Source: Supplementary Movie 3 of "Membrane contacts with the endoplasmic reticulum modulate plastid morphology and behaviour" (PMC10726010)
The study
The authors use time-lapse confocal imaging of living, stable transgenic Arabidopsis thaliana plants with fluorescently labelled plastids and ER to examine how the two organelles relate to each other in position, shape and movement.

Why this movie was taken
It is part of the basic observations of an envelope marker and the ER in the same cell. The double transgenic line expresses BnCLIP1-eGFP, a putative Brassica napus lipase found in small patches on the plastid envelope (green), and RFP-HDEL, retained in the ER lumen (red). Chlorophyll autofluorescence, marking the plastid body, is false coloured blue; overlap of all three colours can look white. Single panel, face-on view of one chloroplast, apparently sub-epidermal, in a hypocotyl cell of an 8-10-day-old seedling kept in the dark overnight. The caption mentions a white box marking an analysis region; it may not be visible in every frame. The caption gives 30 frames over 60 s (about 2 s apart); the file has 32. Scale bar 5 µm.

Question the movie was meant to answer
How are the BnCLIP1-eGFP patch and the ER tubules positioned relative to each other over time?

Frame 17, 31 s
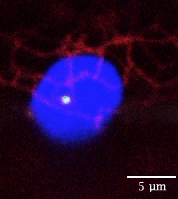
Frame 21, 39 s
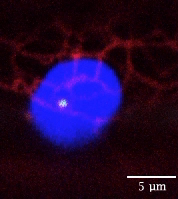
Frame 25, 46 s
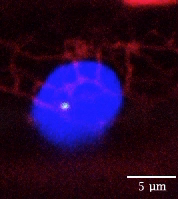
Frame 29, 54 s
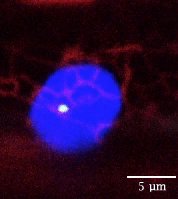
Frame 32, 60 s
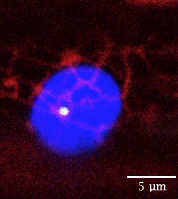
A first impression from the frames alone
A tiny ER ring with the patch at its foot lasts about 35 s while other small polygons close or open. Seen: from about 25 s an ER ring about 1 µm across, bounded by the elbow, its lower arm and a fine strand, sits with the patch at its base. It remains recognisable to 60 s, though sometimes faint. Meanwhile a small polygon elsewhere on the face collapses by 6 s, the polygon on the rim-side flank shrinks to about 0.5 µm², and a tiny ring in the nearby cytoplasm is lost within about 8 s. Established knowledge: small polygons in a tensed tubular network tend to close by junction sliding. Inference: something at the patch or elbow may prop this ring open, so the patch might act as a pinning vertex. This is a different signature of tethering from constant distance to one tubule.

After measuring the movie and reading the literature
Small ER ring beside patch, propping unproven
In one chloroplast, a tiny loop of endoplasmic reticulum beside a marked spot lasts to the end of the movie and ends smaller than it began, and nothing measured shows that the spot holds it open.

The endoplasmic reticulum over this chloroplast is a net of tubules whose meshes open and close over seconds. The first reader noticed a small mesh with the BnCLIP1 patch at its foot, lasting from about 25 s to the end, and suggested that the patch props it open. Two tests would decide this: lifetimes of matched patch-touching and patch-free rings in many cells, and z-stacks. Neither can be run here. The evidence is one ring in one movie.

The mesh is real. It is seen above the patch in 19 of 19 frames from 14 to 32, with its weakest wall above the highest chance value in blank plastid area. Dimming explains some faint frames but not all; the wall is also weak at frame 29.

Two parts of the description change. The pocket is already there, larger, in frame 1. And it ends smaller than it began: within the window, area goes from 2.8 to 1.9 µm². The change is uneven. Area stays at 2.2-3.2 in frames 14-29 and drops in frames 30-32, so the movie shows neither steady closure nor a ring held open to the end.

The comparison used to argue for special stability is weak. Two on-plastid meshes that vanished were already smaller. Of 7 patch-free on-plastid tracks, 5 shrank and 2 grew. The patch-free mesh nearest in size was present in 8 of 8 frames from 25 to 32 without shrinking. Some results favour the first reader: the ring is the longest-tracked of 8 meshes, and only 1 of 7 patch-free tracks spans 35 s. Aligning on the patch favours the ring in this count.

The nearest paper I opened, a liquid-network study of COS7 ER, reports that small polygons shrink on average, intermediate ones survive longest and pinning lowers mobility (PMC11494354). Plant studies map persistent ER points and contact sites that stabilise the mesh. The source paper reports patch-ER proximity and overlap, in Figure 2B from this movie; I found no polygon lifetimes in what I read.

Seen: a small ER mesh beside the patch that persists and ends smaller. Untested: why it persists, whether its floor is ER or patch light in the red channel, and whether its sides lie at one depth. The three other movies opened do not resolve such meshes. An ordinary small polygon is my best reading, at about 65%; pinning is unsupported but not excluded.

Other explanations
1. Patch (or elbow) slows closure as a pinning vertex: about 15%. For: contact in 19 of 19 frames, near-constant area in frames 14-29, longest track of 8. Against: area drops at the end while touching the patch; a similar-sized patch-free basin did not shrink in frames 25-32; n = 1.
2. Ring partly apparent, with patch blur or GFP bleed into red making the floor, or walls at different depths: about 18%. For: simultaneous 488/543 nm excitation, red collected at 555-630 nm; red peaks at the patch. Against: other walls are distinct strands; bright red extends beyond the patch outline in frames 30-32. Masking the patch left the weakest wall almost unchanged in the tested frames, but inpainting used the patch's own rim, so the floor is untested. My bleed-through check in Movie 5 failed on panel offset. No z data.
3. Noise or compression alone: about 2%; contrast in 19 of 19 frames exceeds the null maximum.

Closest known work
Nearest opened: PMC11494354 (passages), ER as an active liquid network. Same: small polygons shrink on average, intermediate ones last longest, pinning lowers effective mobility. Differs: COS7 cells and simulations, no plastids. Left as new: only a single example on a chloroplast face beside a BnCLIP1 patch.
PMC4033215 (opened, passages): plant ER persistency mapping and possible anchor sites; ER-plasma membrane, no plastid patch.
PMC5100027 (opened, passages): SYT1 contact sites stabilise polygonal ER; plasma membrane, mutant.
PMC11255254 (opened, passages): VAP27/ORP2A at ER-chloroplast contacts; no polygons in the passages seen.
PMC10339789 (opened, passages): tension and polygon geometry; theory.
PMC3202582 (not opened, search listing only): BnCLIP1 at plastid-ER contact sites.

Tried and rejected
Basin flooding with a 4 µm² ceiling merged the ring with its left neighbour in many frames, so the left polygon's area and lifetime from it are not used. Two-marker watershed plus capped saddle: the 1.3 µm² cap limits early dark areas, which are dropped. Automatic tracking: identities can switch; the free-cytoplasm track was dropped after viewing. Patch-masking floor test: inconclusive. Movie 5 bleed-through: misaligned, numbers discarded. First script failed on an import.

